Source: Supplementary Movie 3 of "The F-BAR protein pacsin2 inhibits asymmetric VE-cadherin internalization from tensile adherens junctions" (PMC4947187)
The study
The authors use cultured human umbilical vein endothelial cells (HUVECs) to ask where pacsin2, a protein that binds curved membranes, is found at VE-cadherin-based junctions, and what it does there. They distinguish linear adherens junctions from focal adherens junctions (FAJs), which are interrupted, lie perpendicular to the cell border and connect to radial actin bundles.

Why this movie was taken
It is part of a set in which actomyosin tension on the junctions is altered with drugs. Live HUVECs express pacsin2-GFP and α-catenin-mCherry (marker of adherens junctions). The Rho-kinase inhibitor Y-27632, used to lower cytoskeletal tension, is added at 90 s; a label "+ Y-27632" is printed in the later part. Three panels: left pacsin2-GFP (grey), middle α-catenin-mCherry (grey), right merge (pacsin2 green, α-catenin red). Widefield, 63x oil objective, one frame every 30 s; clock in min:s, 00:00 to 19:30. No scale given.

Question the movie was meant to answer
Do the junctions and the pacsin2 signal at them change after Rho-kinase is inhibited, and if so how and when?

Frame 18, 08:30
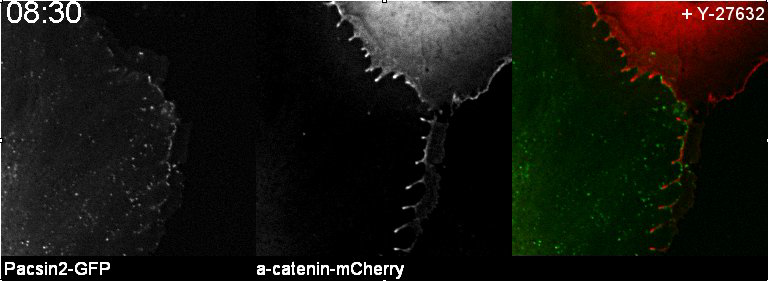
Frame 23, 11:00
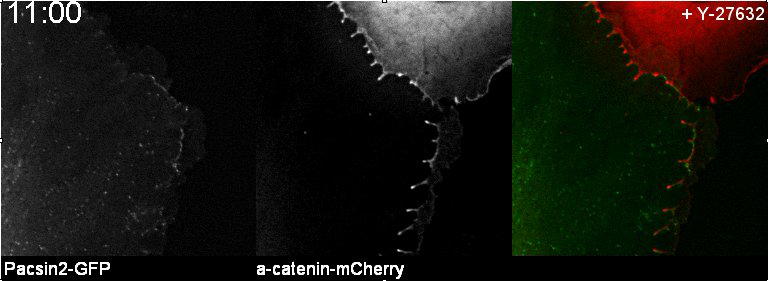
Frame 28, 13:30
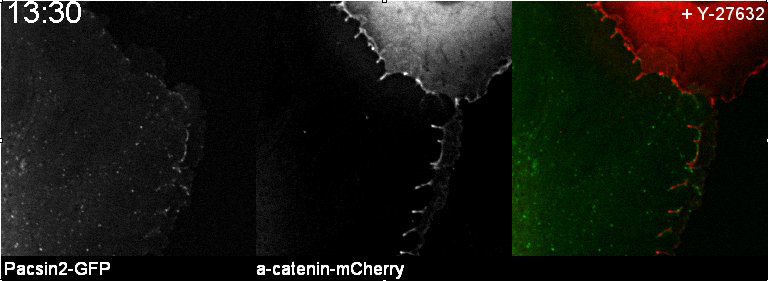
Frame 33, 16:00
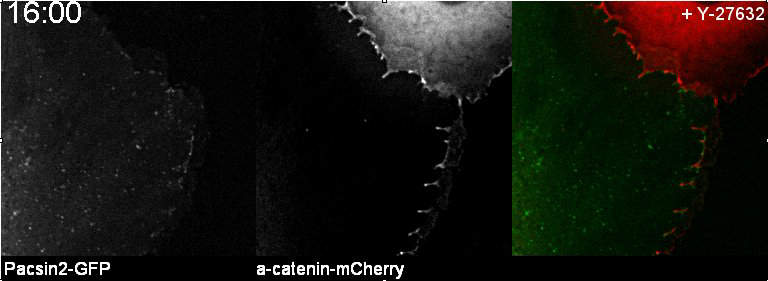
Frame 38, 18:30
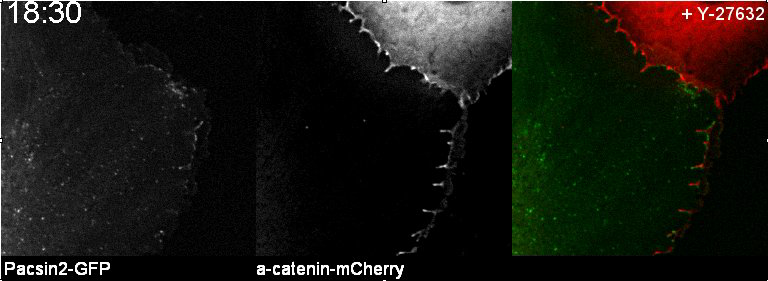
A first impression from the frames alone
Recurrent pacsin2 clusters, once partly ring-like, form at the corner where the upper cell's protrusion retreats or flattens. Seen: puncta gather from 07:30 and peak near 09:30 after the upper cell's lamella withdraws. They gather again from about 16:30, form a dense, partly ring-like cluster at 18:00 as the upper cell's ruffle flattens, then loosen; by 19:30 pacsin2 lines the edge of the upper cell's bulge. Inference: pacsin2 in the left cell may coat membrane indented or left slack by its neighbour's protrusion, or take part in endocytosis of that membrane. This would be recruitment by a neighbour's protrusion rather than by junction pulling.

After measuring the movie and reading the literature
Membrane-curving protein flares twice at a cell corner
In one movie, after a drug relaxed the cells, the membrane-bending protein pacsin2 twice gathered for a few minutes into a patch of dots at one corner where a cell was advancing as its neighbour drew back; what triggers this is untested.

Cause first: it is not established. There is one corner with two episodes, no actin or membrane marker, no Y-27632 repeat movie and no mutant at a matched corner.

What is seen is firm. After Rho-kinase inhibition dims pacsin2 at focal junctions, pacsin2 gathers again at the three-cell corner, mostly off the junction stripes. Small-scale signal in a fixed box rises from 0.037 at 05:30 (frame 12) to 0.179 at 09:30, stays raised, then roughly doubles from frame 32 to 18:00 and returns by 19:30. With junction-marker pixels masked, the two patches rank first and third among transient rises after frame 7; a rise low on the right border ranks second, so the corner is not unique. The ring-like form is one frame.

The proposed trigger, a neighbour's protrusion that retreats or flattens, gets mixed results. The upper cell's edge draws back almost steadily from frame 11, with no distinct second retreat. Faster retreat precedes more pacsin2 by 1.5-2 min in the late box (r -0.60; 1 of 20 circular shifts as strong), but the early box shows no more than chance (30-35% of shifts). An earlier, rougher test found no clear lag. Since the left cell advances as its neighbour retreats, one corner cannot separate the two.

Movie 4, whose legend mentions no drug, helps. In one lobe of a pacsin2-GFP cell, dots become rings and cup-like curves at frames 18-24 while the lobe extends. The neighbour's pacsin2-mCherry over the patch stays at background (6.6-10.3 against about 10). So neither Y-27632 nor a detectable neighbour sheet seems needed there. This repeat, 1 of 5 movies opened, is judged by shape; the box measure did not isolate it.

I favour the left cell's own advancing edge ruffling or folding, with pacsin2 on the curved membrane (about 50%). This fits pacsin2's dependence on curvature binding and its preference for the side with active Rac1. Against it, alpha-catenin signal is raised on the patches even after matching distance from the bright upper cell (9.5 units at frame 37, 0.5 at frame 35), more than bleed-through. A thin neighbour sheet (about 25%) or a junctional plaque (about 15%) could explain that.

The paper passages and figures examined do not describe these patches. Curved, ring-shaped membranes at PACSIN2-positive junctions are known, so this is a new case of a known kind.

Deciding test: many corners in mosaic cells with membrane, actin and fluid markers, with R50D, under Y-27632.

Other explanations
1. Neighbour's protrusion or its withdrawal triggers recruitment (first reader). About 25%. For: faster retreat goes with more pacsin2 3-4 frames later in the late box (r -0.55 and -0.60), with 1 of 20 circular shifts as strong, borderline and at the edge of the lag range; red excess on patches survives distance matching, as a thin overlapping sheet would give. Against: early box r at most 0.48-0.49, 30-35% of shifts as strong; no distinct second retreat; rough area-mask test gave r -0.46 to 0.12 with no clear lag; Movie 4 patch without detectable neighbour signal. One corner, so retreat and the left cell's advance cannot be separated.
2. Junctional plaque where cells overlap (compare), or uptake of junction material. About 15%. For: red excess. Against: early patch pixel correlation weak (-0.16 to 0.37); no red vesicles seen leaving.
3. Endosome-like puncta that gather there by chance. About 8%. For: many scattered puncta nearby. Against: ring-like form, edge location, quick loss.
4. Noise, focus or bleaching. About 2%. Against: multi-frame build and decay, ranks in a check.

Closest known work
Nearest: PMC4947187 (opened). Same: protein, cells, one-sided recruitment; it reports more pacsin2 at faster-moving focal junctions. Differs: patches lie largely off junction stripes and under Rho-kinase inhibition.
PMC13404086 (opened in passages): membrane folds, including ring- and spiral-shaped membranes, at PACSIN2-positive junctions between migrating endothelial cells. Same: curved membrane between moving cells. Differs: electron microscopy, nanoscale, no drug.
PMC8110786 (opened in passages): pacsin2/EHD4/MICAL-L1 tubular structures at trailing ends of asymmetric junctions. Differs: tied to pulled junctions.
PMC7815704 (opened in passages): overlapping lamellipodia leave VE-cadherin plaques; no pacsin passage returned.
PMC6974566 (opened in passages): pacsin2 absent from HeLa invaginations around a neighbour's bacterial protrusions, a caution against the neighbour reading, in another cell type.
PMC9700719, PMC9282494 (abstract openings only): pacsin2 at caveolae.
Left as new: the description of two transient off-junction patches at one corner after Y-27632. A mechanism is not new knowledge here.

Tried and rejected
- Edge-area correlation: no clear lag, rough mask. Replaced by edge lines with a circular-shift null: late box borderline, early box not.
- Bleed-through as sole cause of red excess: too small in interior puncta. Glow from the upper cell explains part, not all.
- Whole-panel spot counting was dominated by the left border; the 'rest' maxima of a check share this and were not used.
- First corner band cut off pixels right of x=170; replaced by fixed boxes.
- Burst ranking in other movies was dominated by moving junctions and text or borders; not used for repeats.
- Literature searches for pacsin2 in ruffles, tension-release lamellipodia and tension-driven caveolae changes gave no direct match.

